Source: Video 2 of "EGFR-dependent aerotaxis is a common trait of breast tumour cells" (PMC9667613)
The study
The authors test whether cells freshly isolated from human breast tumours move in response to oxygen, and compare them with non-tumorigenic MCF10A cells and breast cancer cell lines.

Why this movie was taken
It is an example of the confinement assay on primary epithelial cells from one tumour, T5 (invasive carcinoma of no special type, grade 3, HER2+, ER+, PR+), purified on EpCAM magnetic columns. About 4,000 cells are spotted as a 1 µL drop in a well of a 96-well plate, left to adhere, then covered with a 6 mm glass coverslip, which restricts oxygen supply. The medium contains EGF; no inhibitor is mentioned. Single panel, label-free transmitted-light whole-well view (Incucyte), no fluorescent marker. Printed clock 0 to 48 h; 17 frames, so about 3 h apart if evenly spaced. No scale bar; the starting spot in this assay averages 1.3 mm in radius.

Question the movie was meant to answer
How does the position and arrangement of the cells in the spot change, if at all, during 48 h under the coverslip?

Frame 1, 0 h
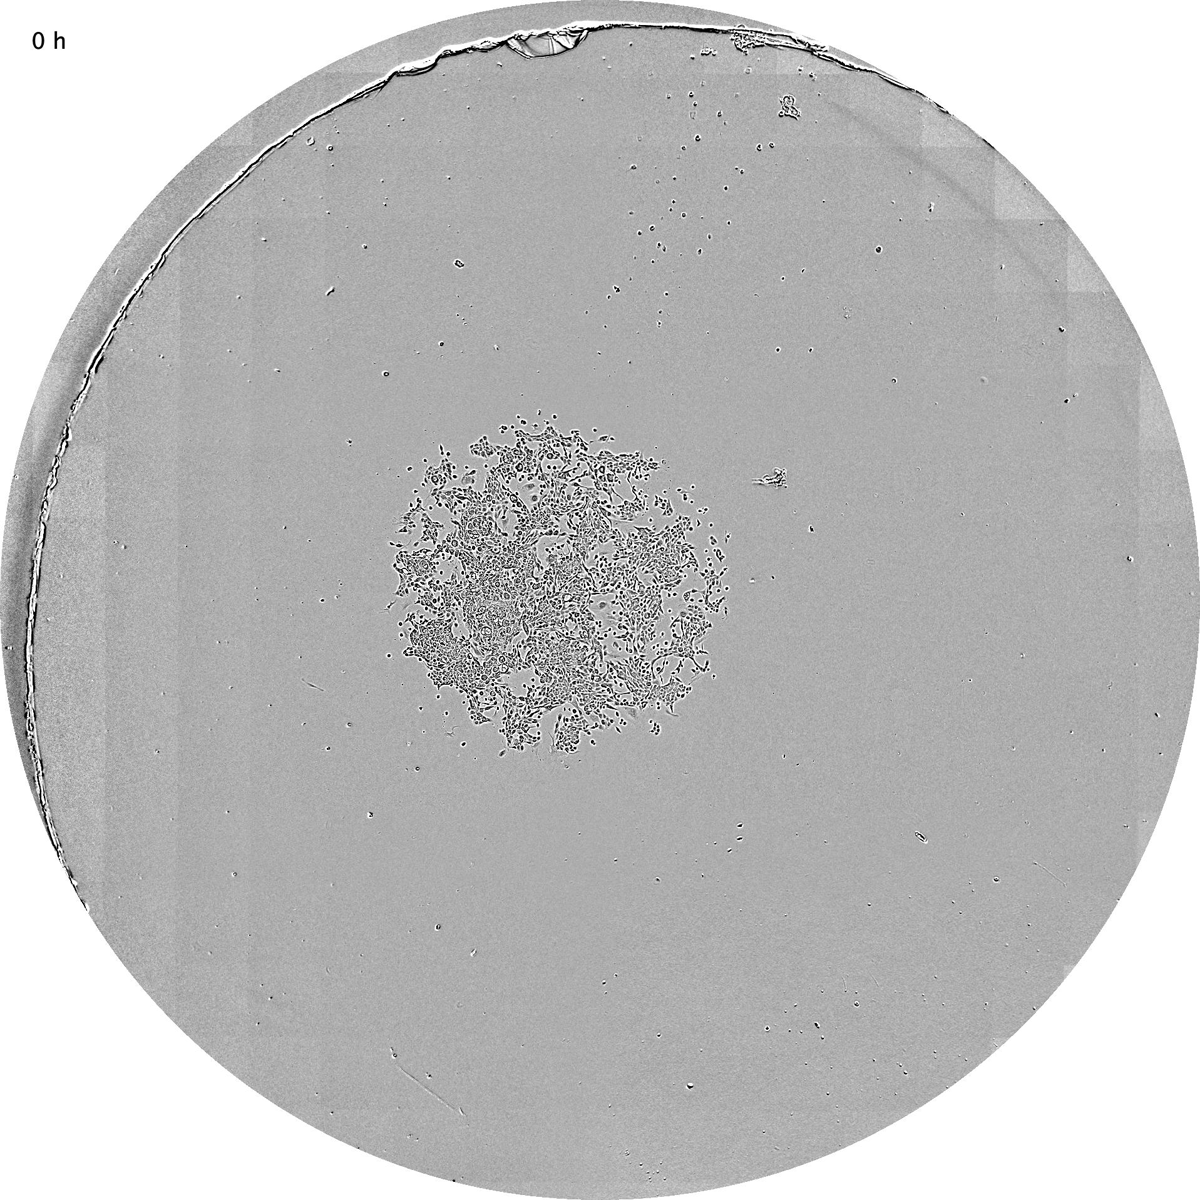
These primary epithelial cells from one HER2+, ER+, PR+ breast tumour have settled as a patchy colony, and the coverslip has made oxygen supply a local problem for them. Mitochondria in respiring cells consume oxygen, while resupply must now come mainly by lateral diffusion from the coverslip's rim, whose edge arcs along one side of the well. Thousands of crowded cells should therefore deplete oxygen beneath themselves, most deeply at the colony centre, and create a gradient rising outward. In other confined cells, such self-generated gradients can guide outward migration (aerotaxis); whether these tumour cells respond is the question. EGF in the medium supports motility and proliferation, so spreading alone would not prove oxygen sensing.

At 0 h the colony is compact and roughly round, still reflecting the deposited drop. Cells form dense, cobblestone-like islands joined by strands, with cell-free gaps between them; this suggests that cell–cell contacts have formed. Some cells are elongated and presumably spread on the substrate, whereas small rounded cells at the margin may be loosely attached or dying. No organised ring or outward front is present. The colony lies nearer the visible coverslip edge than the opposite side, so its oxygen supply may be asymmetric, although oxygen itself is not measured here.

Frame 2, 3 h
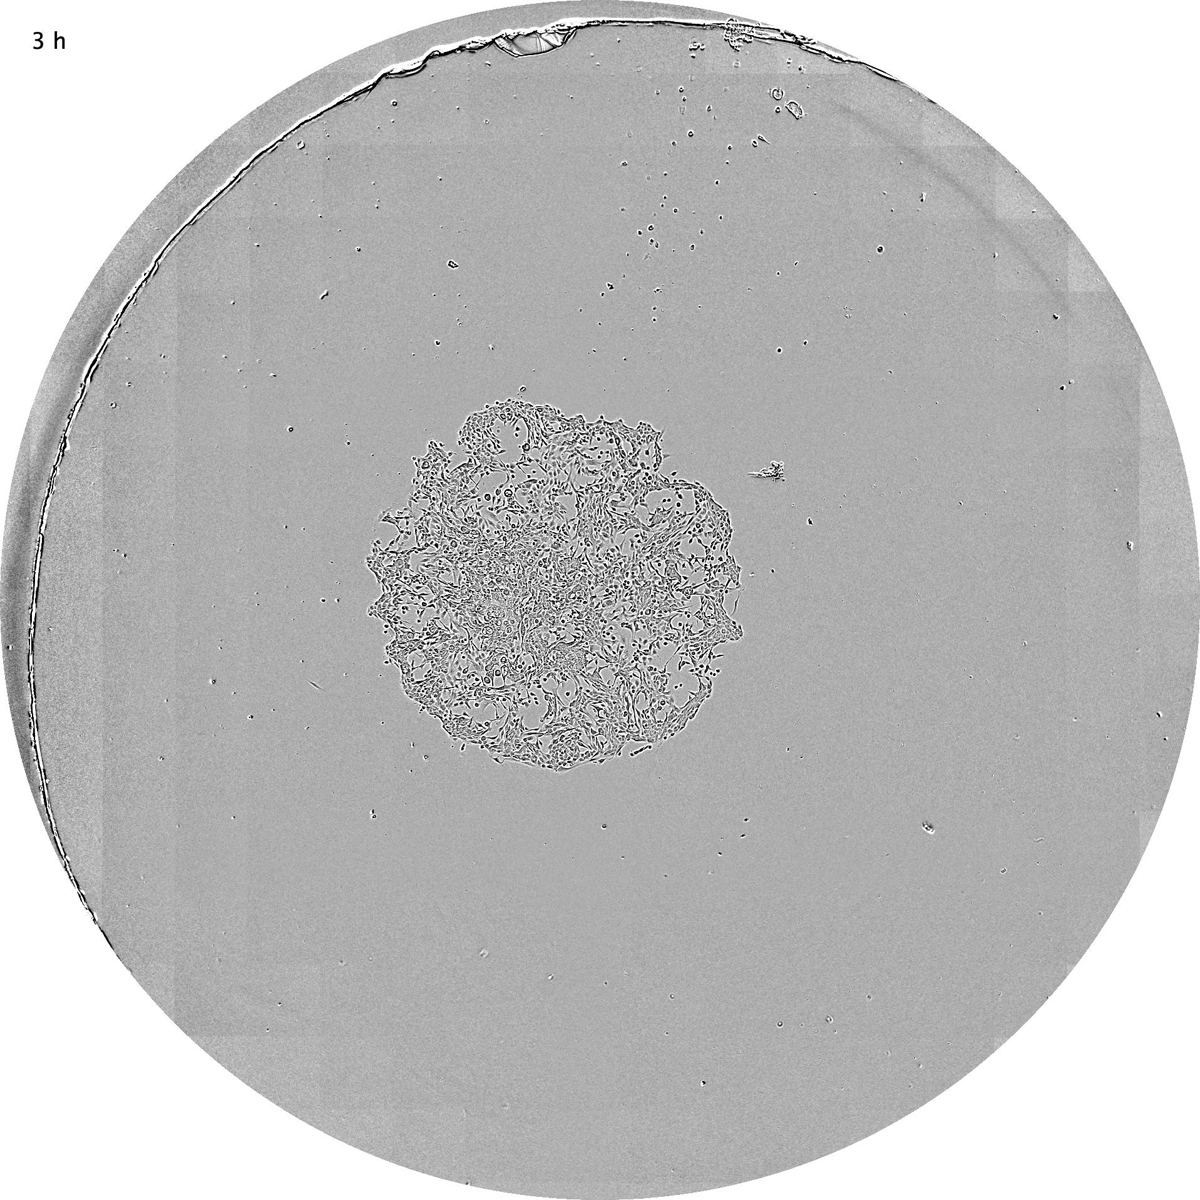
The colony is dispersing outward as its crowded islands loosen into a connected network of moving cells. Its radius has grown by roughly a tenth in 3 h, about equally on all sides, with no clear bias toward the nearby coverslip edge. Cells at the margin have joined into nearly continuous, scalloped arcs. Behind them, many cells have elongated, often along the radius, around open gaps, while the centre stays densest.

Division could hardly redistribute cells this quickly, so spreading and migration probably dominate, driven by actin protrusion and new substrate adhesions while cell–cell contacts hold the arcs together. Oxygen depletion beneath the colony could already be giving cells an outward direction, but EGF-stimulated motility into free space would look similar at this stage.

Few of the rounded cells I called possibly dying remain isolated outside the margin; many were probably viable and joined the advancing edge or were overtaken by it.

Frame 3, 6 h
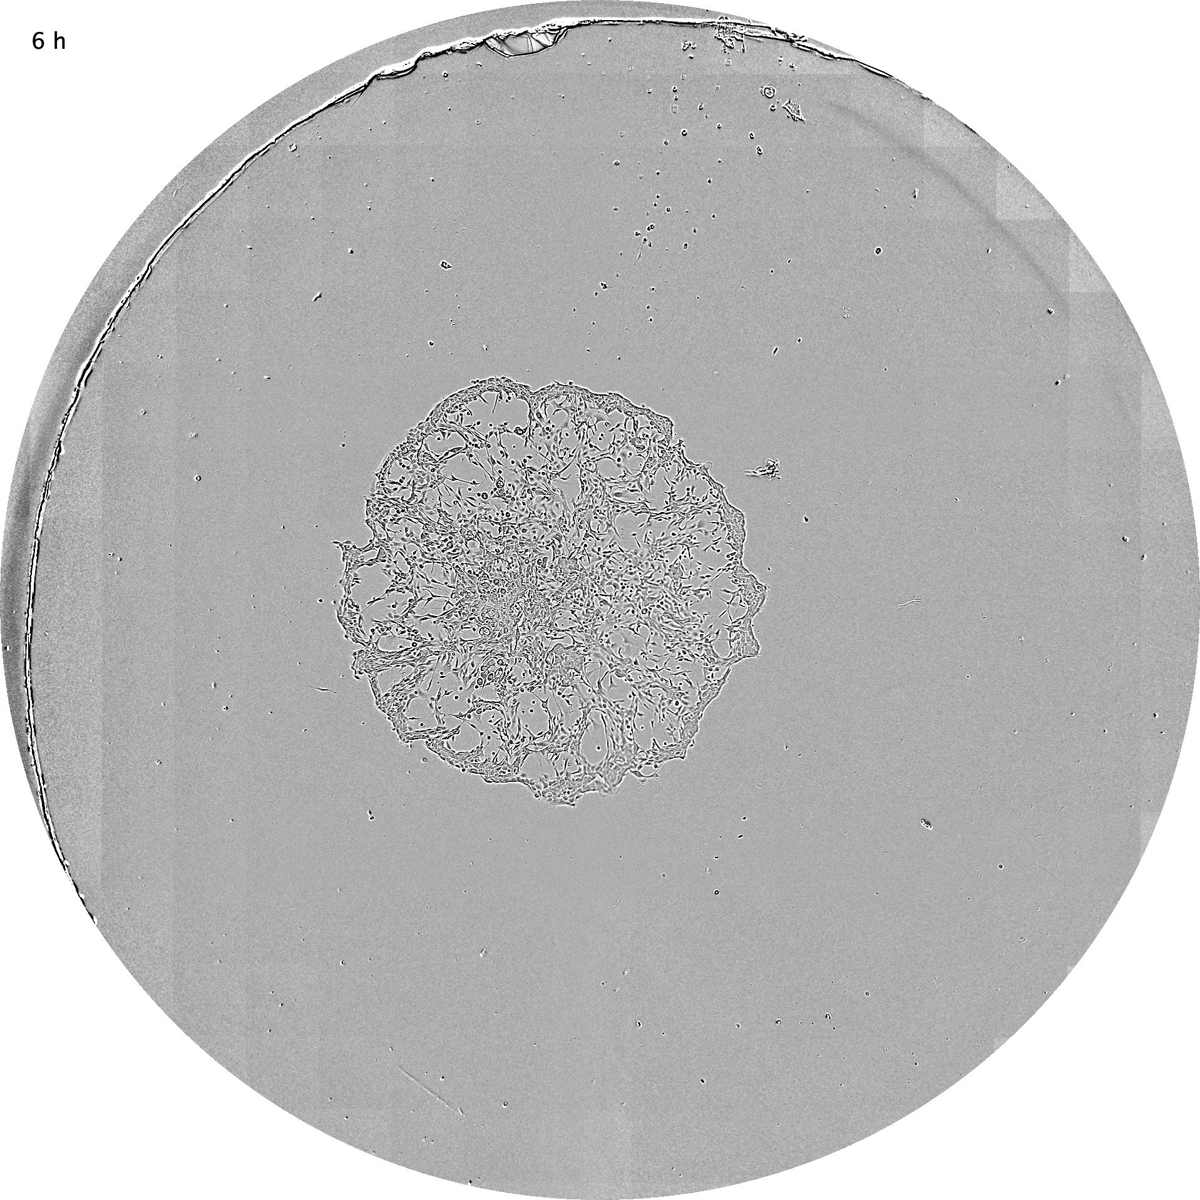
The tumour cells are organising into a collective outward front: the separate marginal arcs have fused into an almost closed, cohesive ring a few cells thick. The colony's radius has grown by another 13%, faster than before. The outline stays roughly round, but the side facing the nearby coverslip edge has advanced about one and a half times as fast as the far side, or more. Better oxygen supply there could contribute, but that side was also seeded more densely at 0 h. The ring's cells have closed the deeper notches in the margin, and almost none travel alone ahead of it, so cell–cell adhesion probably still couples them.

Behind the ring, cells have thinned out and the gaps have widened, crossed by radial strands of elongated cells that still link the front to a dense centre. The strands may be cells following outward, or tethers stretched as the ring pulls away.

Random dispersal alone should not concentrate cells at the edge, so this pattern favours directed movement. A self-generated oxygen gradient could supply the direction, but adhesion, contact inhibition and EGF-driven movement into free space remain possible. Rounded cells within the gaps may be dividing, poorly attached or dying.

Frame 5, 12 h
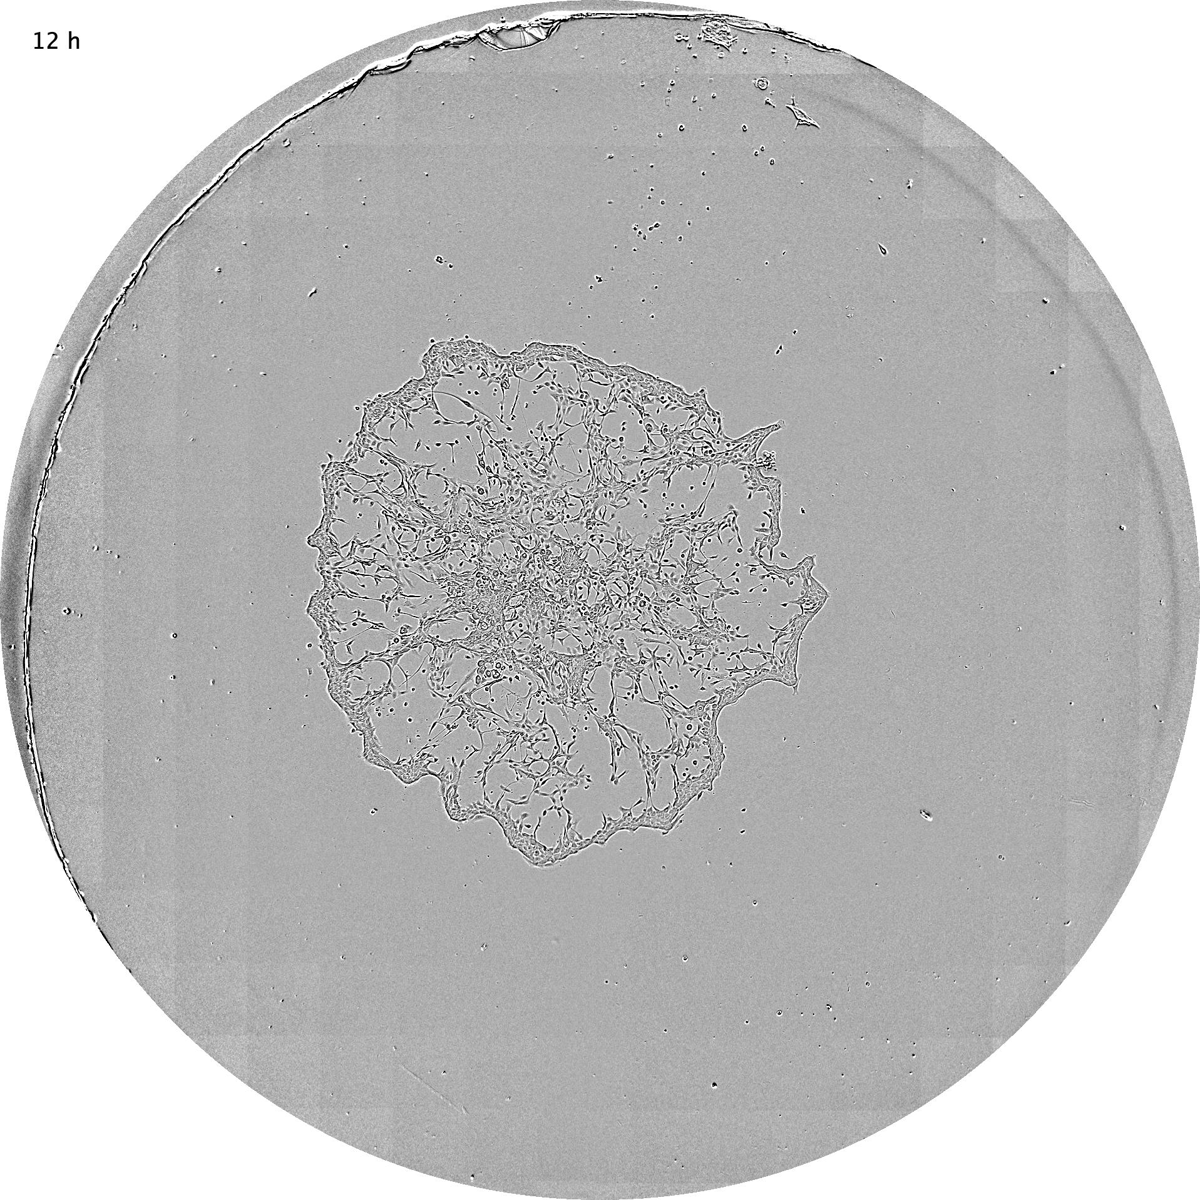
The tumour cells' collective front keeps advancing at a nearly steady pace: the colony's radius grows about 10% and then 9% in successive 3 h steps, roughly 35 µm/h if the coverslip is 6 mm across. A travelling oxygen gradient, maintained by the cells' own respiration, could drive it. Steady speed alone does not show this, because colony models with only random motility, division and contact inhibition also reach a constant edge speed (PMC7174381); EGF-stimulated movement into free space therefore remains possible.

The ring stays continuous and a few cells thick despite its longer circumference, so its cells probably spread, divide or gain recruits from behind. Its margin has become lobed, with pointed projections suggesting leader cells pulling neighbours. One part has reached a small aggregate that has lain outside the colony since 0 h without spreading or changing form, so it is probably debris rather than live cells.

The front is now advancing faster away from the nearby coverslip edge, so proximity to that edge alone does not set its speed.

Inside, the centre is thinning and the remaining cells form a looser, less radial mesh; many seem to be left behind rather than following the front.

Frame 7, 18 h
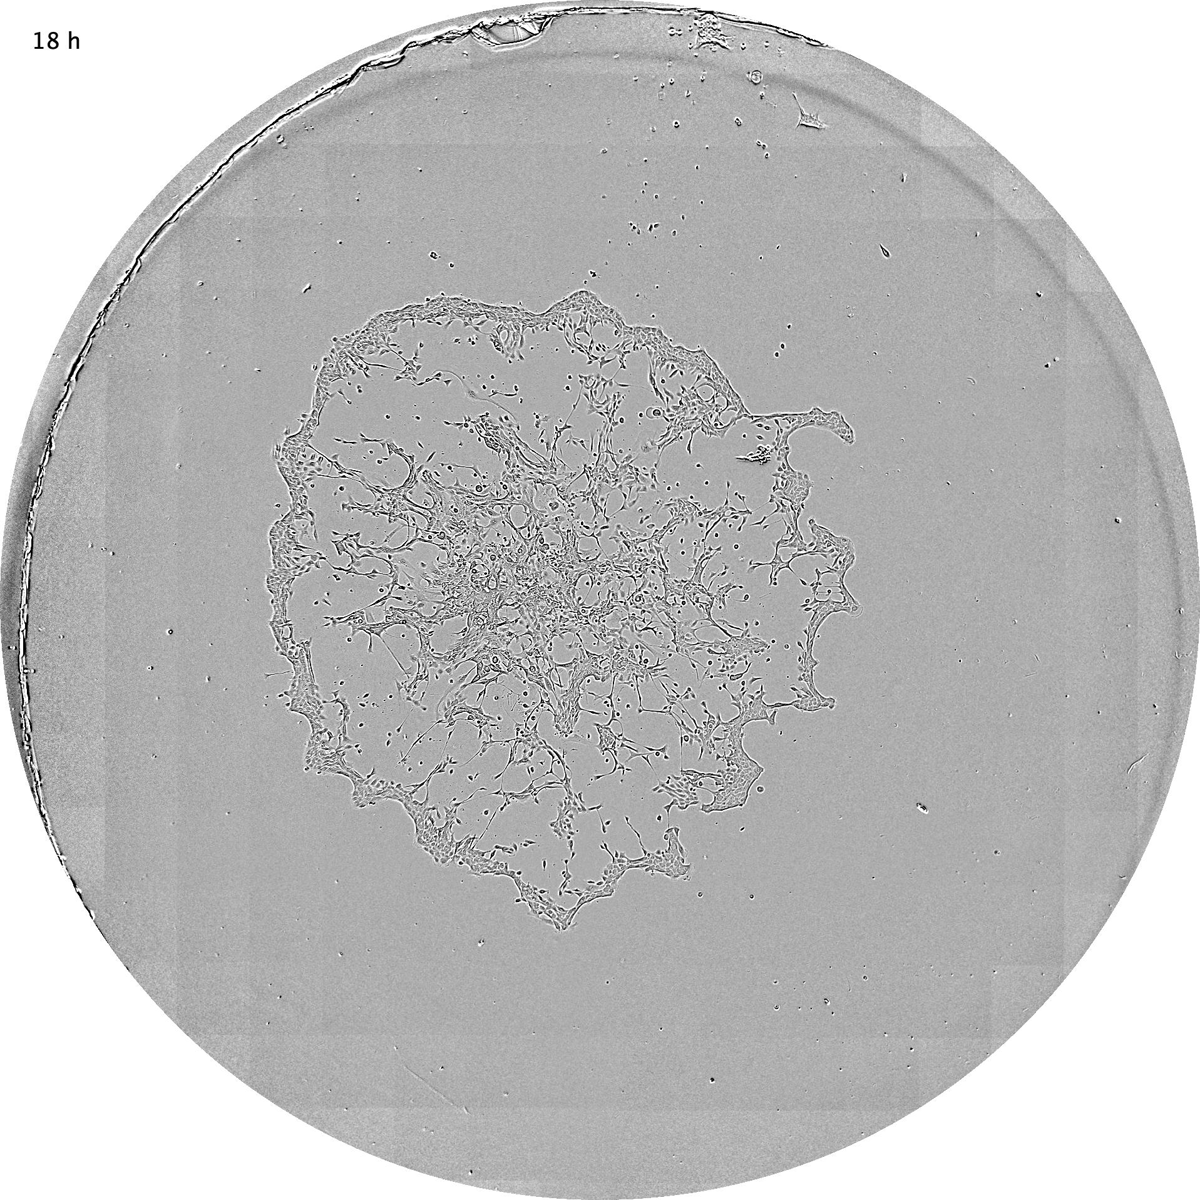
The tumour cells' front is pulling away from the colony it came from, without slowing: mean radius grows about 17% in 6 h, still roughly 35 µm/h. Most strands joining ring to interior have snapped or retracted, leaving a wide, sparsely populated zone, especially toward the nearby coverslip edge. The front therefore does not need crowding pressure from the core; its cells probably generate their own traction. In a self-generated gradient, the ring would sit where oxygen changes steeply, while cells behind might lack a clear directional cue, but oxygen is unmeasured.

Cohesion is now strained. The ring has opened on the side away from that edge, and a multicellular finger has lengthened ahead of it, so recruitment and division probably no longer fully match the growing circumference.

Advance toward the visible coverslip edge now equals or exceeds that on the far flank, so the opposite bias I noted at 12 h was not sustained. The remaining cells form a branched central network, many still elongated and spread, so being left behind need not mean death.

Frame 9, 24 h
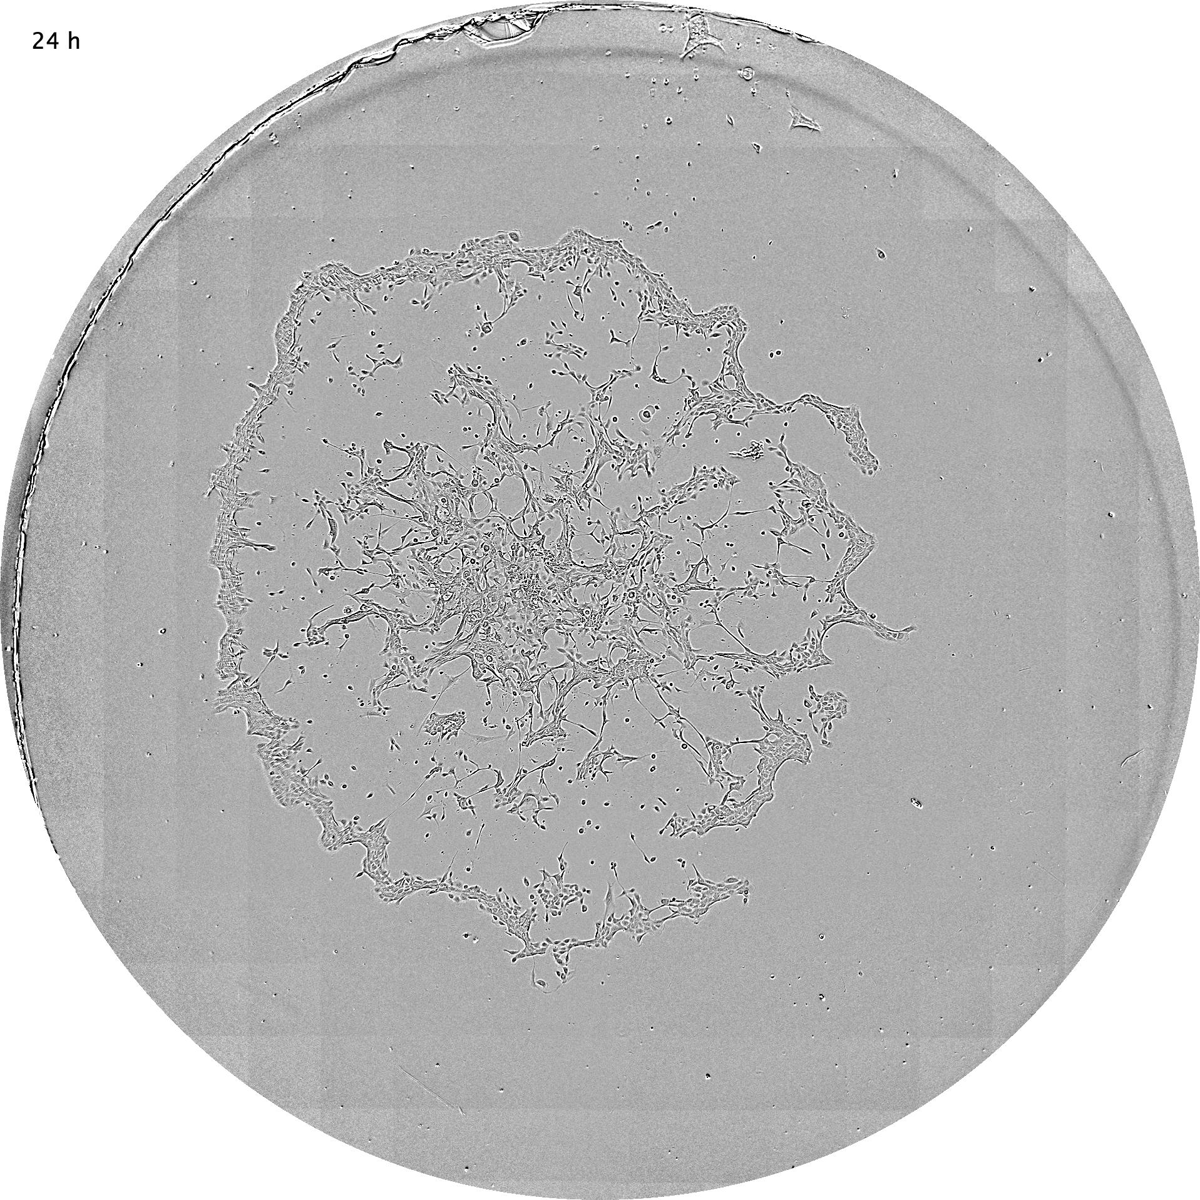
The tumour cells still migrate outward as a sheet, but their front is becoming uneven: intact sectors advance while broken ones lag. Mean radius grows about another 16%, still just under 40 µm/h. The unbroken arc facing the visible coverslip edge covers roughly 45 µm/h, while parts of the opposite flank manage about half that or less. That arc may sense a steeper oxygen gradient, helped by supply from the rim, whereas fragmented sectors may have too few respiring cells to maintain one; surviving links to the core could also hold them back. None of these is tested here.

On the slow flank, a gap that had been nearly bridged midway reopens, another break appears, and a small cell island is left detached and almost stationary. The earlier multicellular finger has curled sideways, so it no longer looks like a leader, while a second finger has grown outward from the neighbouring segment beside the new break.

In the fast arc, the last tethers have gone and many cells point across the band with trailing processes, consistent with their own traction. The core network barely moves, so the sparse zone widens.

